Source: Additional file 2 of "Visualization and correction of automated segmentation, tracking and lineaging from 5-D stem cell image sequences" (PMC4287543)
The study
The authors present LEVER 3-D, software that segments, tracks and builds lineage trees of neural stem cells in 3-D time-lapse confocal images, and lets users check and correct the results. Samples are live wholemount explants of the adult mouse subventricular zone, from transgenic mice with GFP- or tdTomato-labelled neural stem cells; which line is shown is not stated.

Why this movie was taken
To show analysis results with the image data for one clone. Left: 3-D rendering, apparently stem cells in green and the isolectin channel (blood vessels and ependyma) in red; display colours are assigned in software. Wire meshes are convex hulls of segmented cells, coloured by track; a white mesh, where drawn, marks a cleavage plane. Right: the clone's lineage tree with numbered tracks, time in hours downwards, distance to the nearest vasculature in voxels across; the red horizontal line appears to mark current time. Stacks in the study were taken about every 20 min; no scale bar visible.

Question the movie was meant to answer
How do cells of one clone behave over time, and where do they lie relative to the vasculature?

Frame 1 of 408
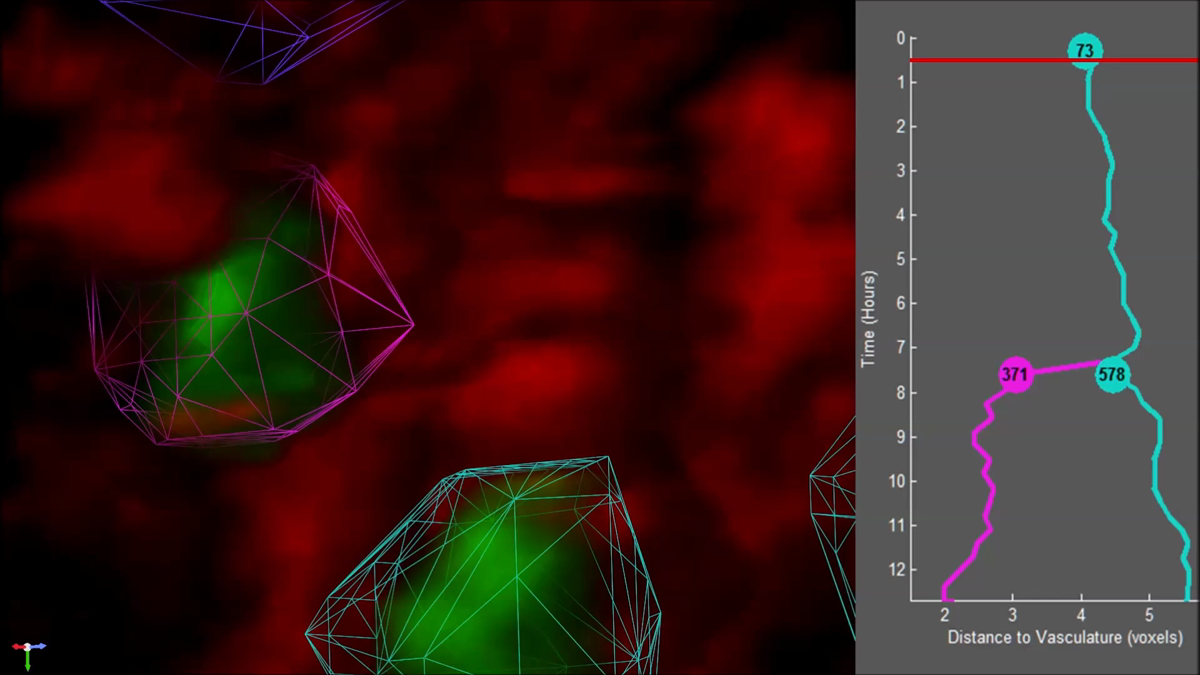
The adult subventricular zone is a germinal niche lining the brain's lateral ventricle. In other work, its astrocyte-like stem cells contact both ventricular fluid and blood vessels, and give rise to transit-amplifying cells and then neuroblasts bound for the olfactory bulb. Endothelial cells help regulate this sequence: contact-dependent ephrinB2 and Jagged1 restrain proliferation while maintaining stemness [PMC6581678], whereas laminin in the vessel basement membrane, bound through α6β1 integrin, supports adhesion and proliferation [PMC5156690]. This explant keeps that architecture but presumably lacks blood flow, and the movie asks how one clone behaves near its vessels.

The tree says that at about 0.5 h the clone is a single undivided cell, track 73, some 4 voxels from the nearest vessel. The tissue shown does not obviously match: two reporter-labelled cell bodies are prominent, with hulls in the shades of daughters 371 and 578, lying among diffuse isolectin-labelled patches and bands. They may be the daughters at another displayed time, so neither can be taken as the founder yet. Isolectin labels both endothelium and ependyma, so these blurred bands cannot all be called vessels.

The precomputed tree places division near 7.3 h, with 371 subsequently nearer the vasculature and 578 farther away. That suggests asymmetric positioning, but does not establish different fates, and no mitosis is visible yet.

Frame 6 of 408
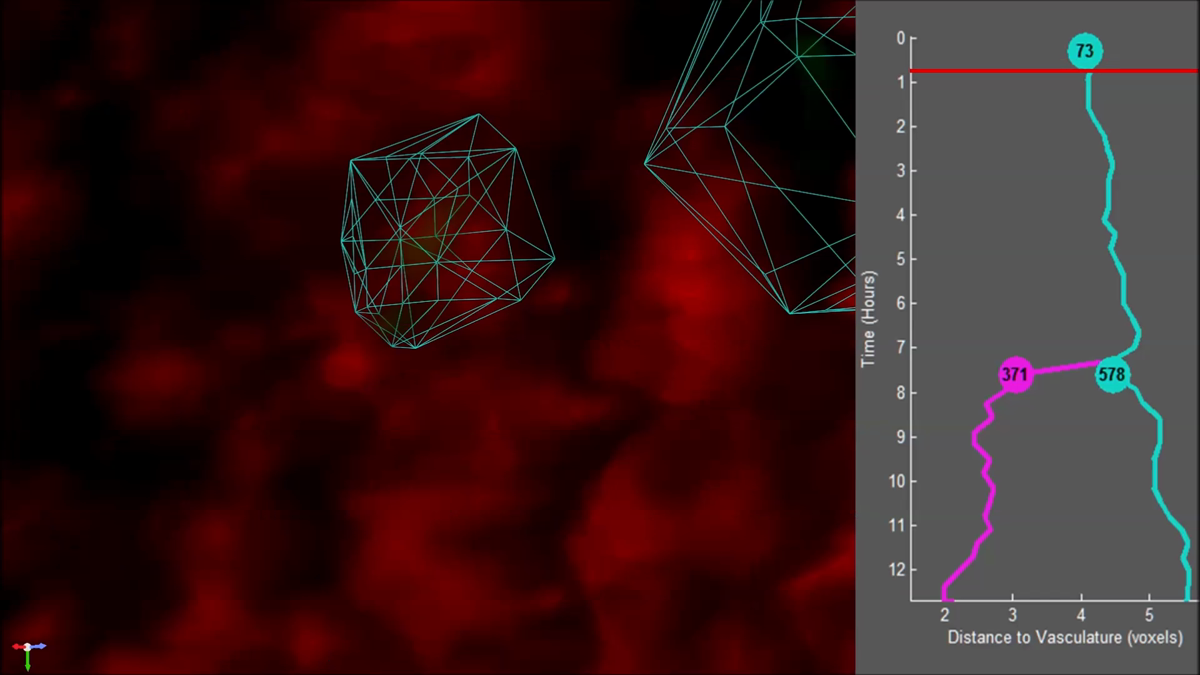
Track 73 is still a single undivided cell at about 0.75 h, and its plotted distance to the vasculature holds near 4 voxels, so there is no evidence yet of approach to a vessel or entry into mitosis. The surrounding tissue and cell arrangement are replaced all at once, within a few minutes of plotted time. Cells cannot reorganise that fast, so this is a change of displayed time point or view, not migration.

The compact cell now near the centre is probably the founder, though a larger neighbour shares its hull shade. It lies within or behind a patch of isolectin-labelled tissue, and its reporter is barely detectable, much dimmer than in the two cells shown before. Fluorescent reporter proteins generally last for hours, so this probably reflects a different cell, depth or covering tissue rather than lost expression.

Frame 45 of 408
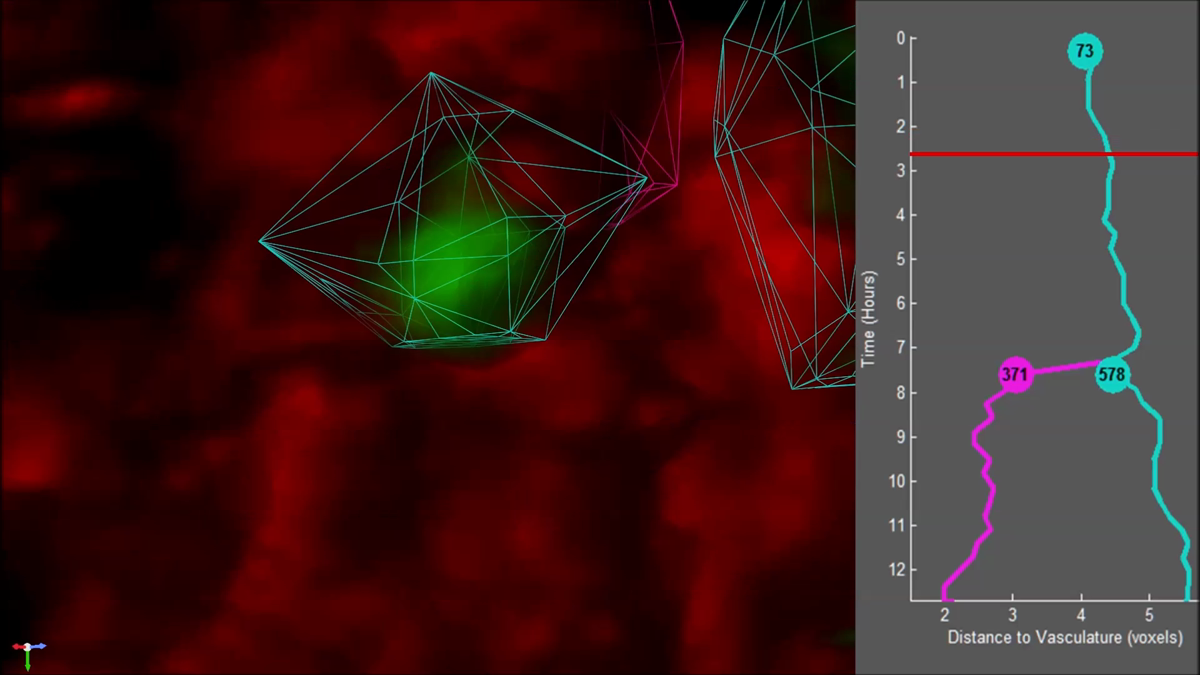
Track 73 remains one undivided cell through about 2.65 h and still shows no approach to a vessel: its plotted distance edges up from about 4.1 to 4.4 voxels. That fraction of a voxel is too small to call directed migration.

The central cell, the likely founder, goes from barely detectable to a bright body. Its peak brightness levels off by about 1.8 h, but its labelled area keeps growing, so its total signal rises by roughly half again by 2.65 h. Reporter synthesis could contribute, but such a fast rise probably owes more to the cell coming into better optical view. The cell starts within or behind isolectin-labelled tissue and emerges from it, and that tissue shifts around it from one stack to the next. It need not mean activation.

The cell's hull pulls out into corners, then rounds up, then spreads again. A convex hull exaggerates any thin process or stray pixel, so process probing is possible but unproven. No cleavage plane appears. A differently shaded hull emerging nearby cannot be 371, still hours from birth, so shade alone does not identify a track.

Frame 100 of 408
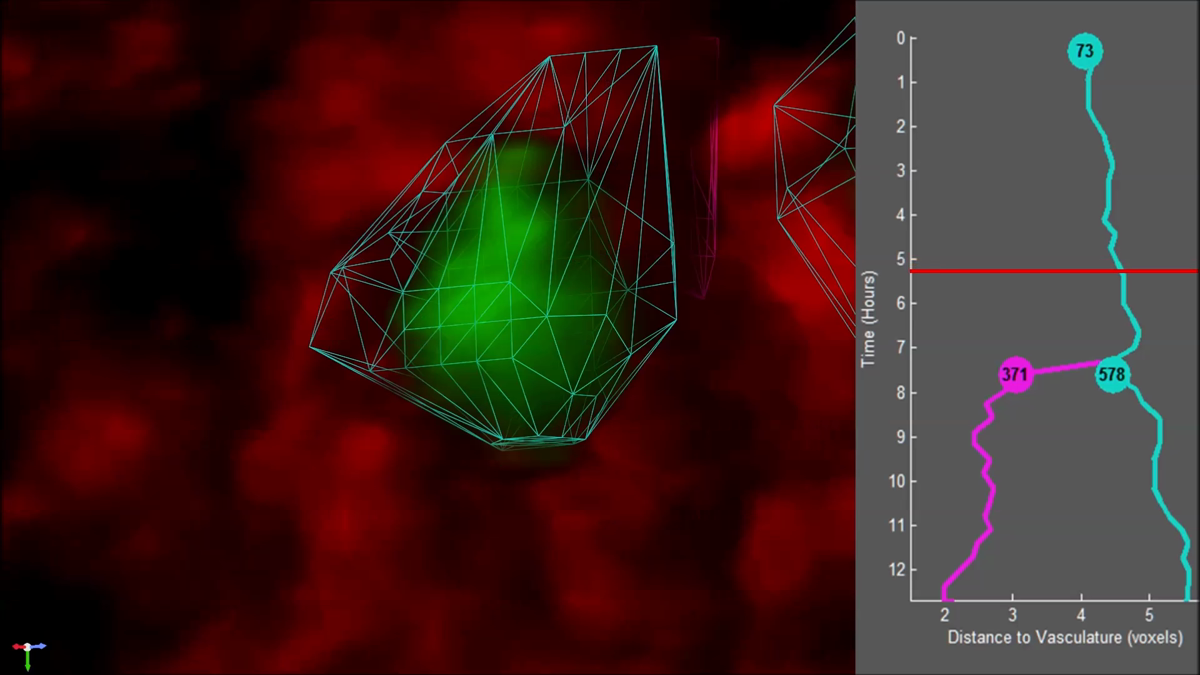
Track 73 is still one undivided cell at about 5.25 h, but its reporter-labelled body has changed from a compact mound into a much larger, upright pear shape. The enlargement is gradual, and the labelled area roughly doubles in 2.6 h. Equal growth in all directions would mean nearly three times the volume. Growth before division may contribute, but biosynthesis alone is unlikely to work that fast: cultured activated stem cells from this region take about 13 to 16 h per cycle [PMC4759590]. More likely the cell body is reshaping, or more of it is becoming bright enough to see.

The upper taper persists while the hull's far corners come and go, so elongation is better supported than any particular process. With about two hours left before the plotted division, the cell shows neither lasting rounding nor a cleavage plane, which suggests interphase.

Its distance to the vasculature rises only from about 4.4 to 4.6 voxels, and the cell drifts along with the isolectin-labelled tissue around it. The cell is reshaping nearly in place within that tissue, not moving toward a vessel.

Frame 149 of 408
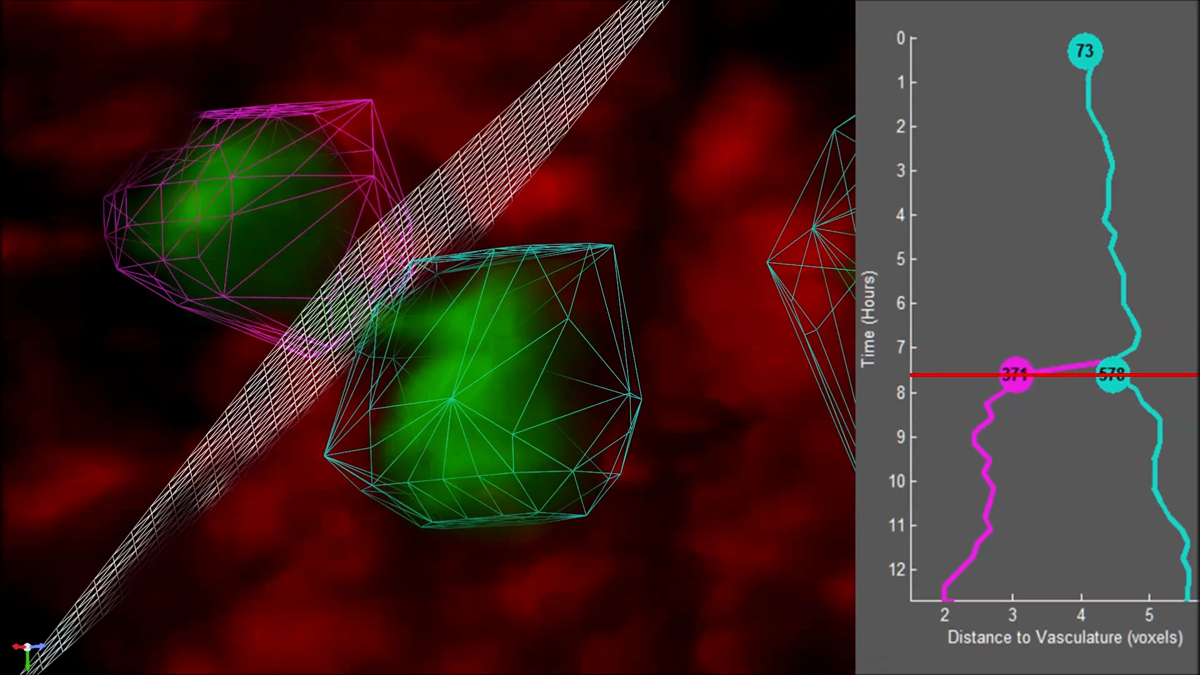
Track 73 divides, and one stack catches it part-way. At about 7.2 h it is still one body, broader and blockier than the earlier pear shape but without a clear rounded phase. By about 7.4 h it lies within one hull but is drawn out into two unequal lobes: the bright main mass, and a dimmer lobe reaching to where daughter 371 will lie, joined by continuous reporter signal with a shallow dip between them. This looks like late elongation or early cytokinesis, though a furrow is not resolved. By 7.6 h daughters 371 and 578 lie on either side of the computed cleavage plane, and the signal between them has dropped to a faint trace. The main mass barely moves, while the smaller lobe shifts away and fills out.

A short reporter-labelled arm still reaches from 578 toward 371, where the joining signal was, so it is probably left from that connection; a re-extending process remains possible. Daughter 371 looks smaller and dimmer, but viewing depth could contribute, so unequal inheritance is unproven.

The mother drifts to about 4.9 voxels from vasculature, then back to about 4.6. The daughters start at roughly 3.0 and 4.5, so most of their difference arises across this division step. The intermediate shape makes a wrong link to a neighbouring cell less likely, but position alone does not show different fates.

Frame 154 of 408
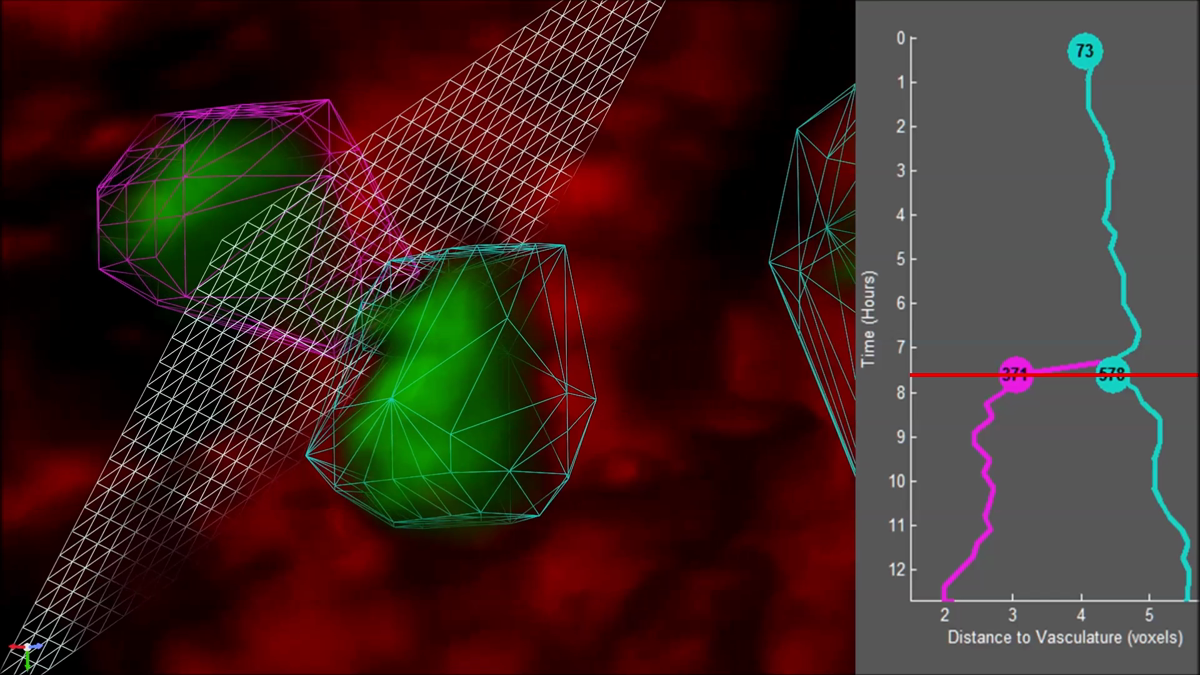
The clone does not change here: plotted time stays at about 7.6 h while the view turns around the newly separated daughters. The shifting outlines of 371 and 578 are therefore changes of perspective, not migration or reshaping.

The turn does test the division geometry. The daughters stay on opposite sides of the computed cleavage plane as it opens from nearly edge-on to oblique, which supports two bodies separated in depth as well as across the view. The plane is inferred from the segmentation, so it shows neither a furrow nor the spindle axis directly. Daughter 371 still looks smaller and dimmer, but a modest turn cannot exclude depth effects. The short arm of 578 becomes less distinct, so whether it bridges the sisters remains open.

Isolectin-labelled patches slide past 578 and the neighbouring cell, so they lie at different depths. Apparent closeness in one view is not vessel contact; the plotted distances, about 3.0 and 4.5 voxels, are better evidence.

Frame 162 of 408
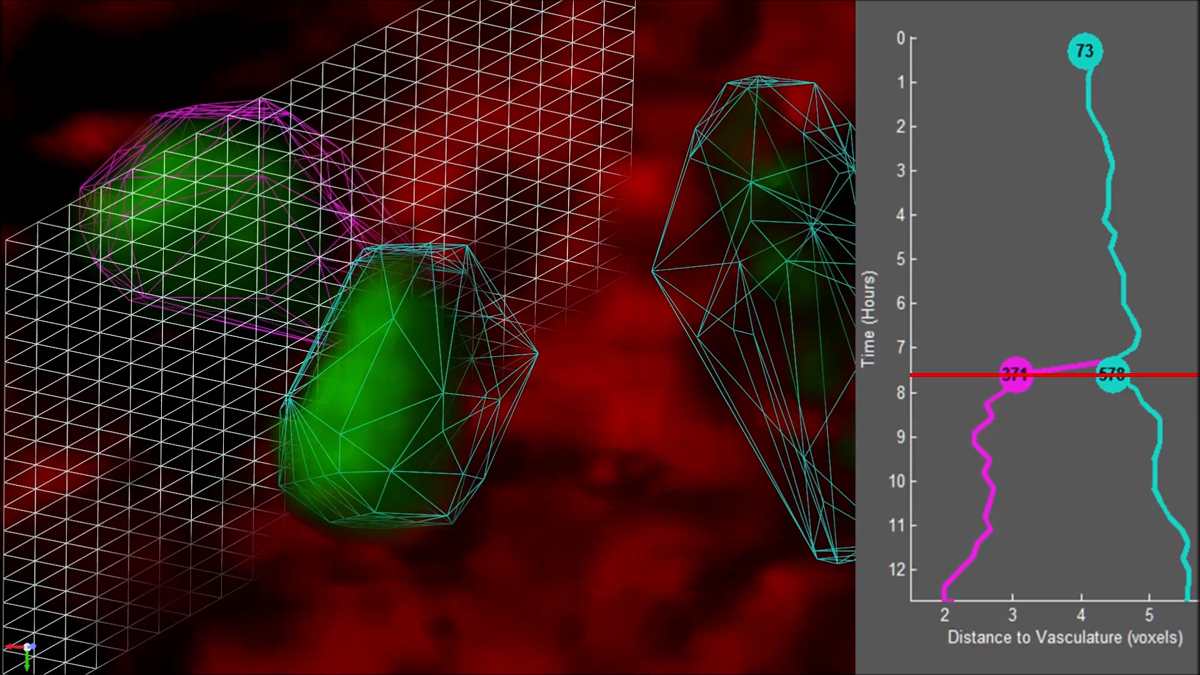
The clone is still held at about 7.6 h as the view keeps turning, so neither daughter is moving or changing shape. Their plotted distances to the vasculature stay near 3.0 and 4.5 voxels.

The new angle weakens my impression of an unequal division. Daughter 371 now presents a broad, more evenly labelled body, with a projected area closer to that of 578, which narrows into an upright, elongated form. The projected area of 371 goes from about six tenths to about three quarters of its sister's. Much of the apparent size difference was therefore probably perspective. Nearly equal daughters could still take different fates, because fate determinants need not follow cell size.

The notch that set off 578's short arm disappears into a smooth outline because the turn carries the arm behind the body, so this view says nothing against a link to its sister. A corner of 578's hull appears on the other side at the level where the arm ended. It encloses a dim zone that could hold the arm, seen from a new side, although a convex hull can also enclose space outside the cell.

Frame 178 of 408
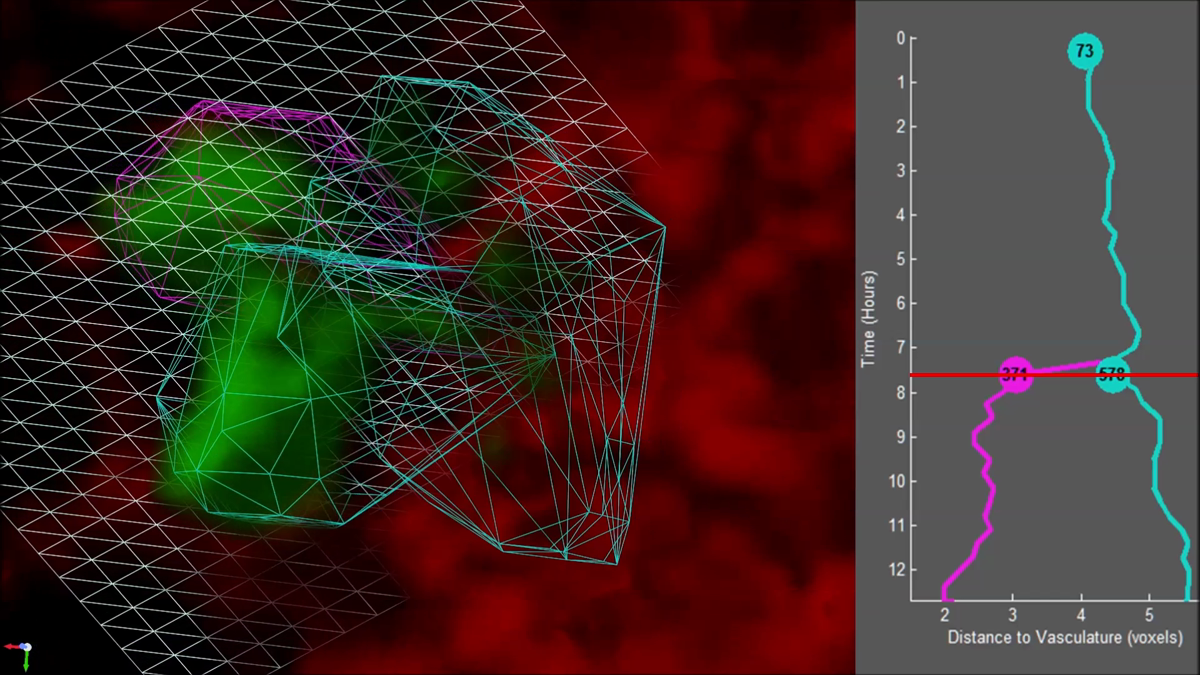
The clone is still at about 7.6 h, so nothing is moving; the turn instead reveals more of daughter 578's architecture. A dim, reporter-labelled arm emerges from the upper part of its body and runs toward the far corner of its hull. It sits at the same level on the cell as the short arm first seen pointing at 371, so it is probably that arm carried round by the turn and now seen in length. It is a real extension of labelled signal, not only empty space inside a convex hull.

The hull of 371 also narrows to a tip alongside this arm, so the arm lies along the meeting zone of the two sisters. That keeps a link left from cytokinesis at least as plausible as an independent process. The arm runs mostly along the imaging depth axis, where blur is greatest, so its true length and thickness are uncertain. In other work, adult subventricular stem cells send basal processes to vessels [PMC6581678], but no contact is resolved here.

The neighbour now overlaps both daughters only in projection. Its dim, separated patches within one long hull could be an elongated cell or several merged objects.

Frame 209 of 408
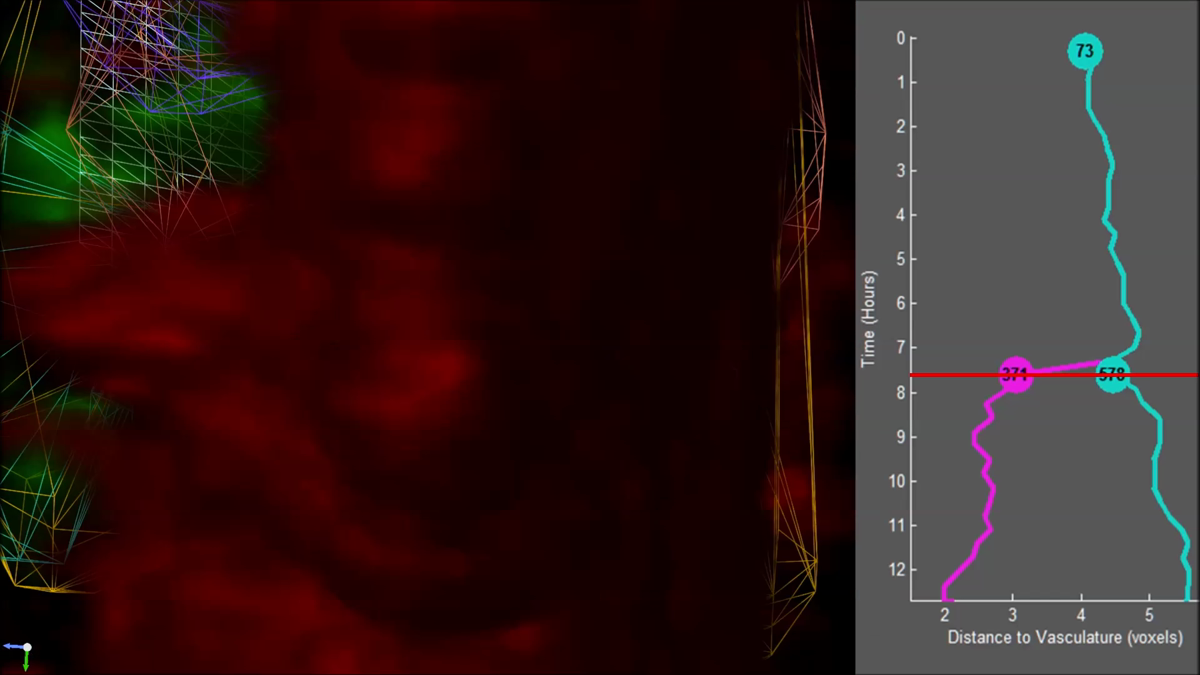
The clone is still held at about 7.6 h, so neither daughter moves; the continuing turn, followed by an abrupt shift of view, shows the niche from another side. The arm of daughter 578 stays attached to the upper part of its body through the turn and tapers toward the same hull corner. That favours a real extension over a surface lobe, though the side view also lies along the depth axis, where blur would lengthen it. Because the tip of 371's hull keeps running beside it, a remnant of the sisters' connection is not excluded. The arm also points toward a thick isolectin-labelled mass, but contact is unresolved and that mass could be vessel or ependyma.

Daughter 371 narrows to a compact, rounded profile and is then partly hidden beside this tissue. That agrees with its shorter plotted distance, about 3.0 against 4.5 voxels, though overlap alone proves nothing. The neighbour swings past 578 to its other side, confirming that it lies at a different depth.

Neither daughter can be identified confidently at the end. The remaining labelled cells, with hulls of other shades, border broad isolectin-labelled tissue and probably include other lineages.

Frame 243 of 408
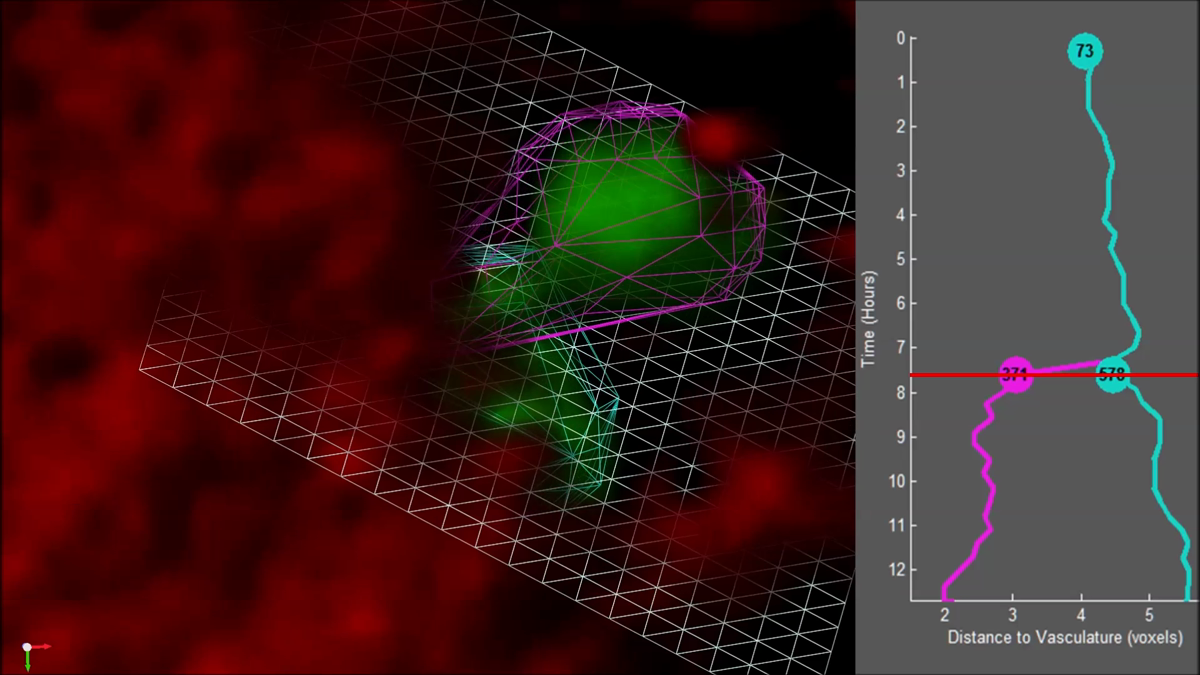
The clone is still held at about 7.6 h, so neither daughter moves; the turning view brings 371 out from behind isolectin-labelled tissue, with 578 then appearing beyond it across the computed cleavage plane. Seen from this side, 371 has a broad, strongly reporter-labelled body, while 578 shows only as dim, broken patches. This reverses their earlier brightness order, so the dimmer look of 371 was probably a viewing effect and gives no support for unequal reporter inheritance.

A dim tail of reporter signal runs from 371's side toward 578, inside the overlap of the two hulls. This is where 578's arm should lie, so a second, nearly opposite direction also places labelled material at the sisters' meeting point. Which cell owns it cannot be told.

An isolectin-labelled structure abuts or overlaps the edge of 371's hull, in keeping with its shorter plotted distance (about 3.0 against 4.5 voxels). It changes from a streak to a compact spot as the view turns, so it could be a vessel segment turning end-on or a small object stretched by depth blur; contact is unproven.

The larger isolectin-labelled expanse now looks like a mottled sheet with dark gaps, which might be ependyma seen face-on, though a dense vascular bed could look similar.

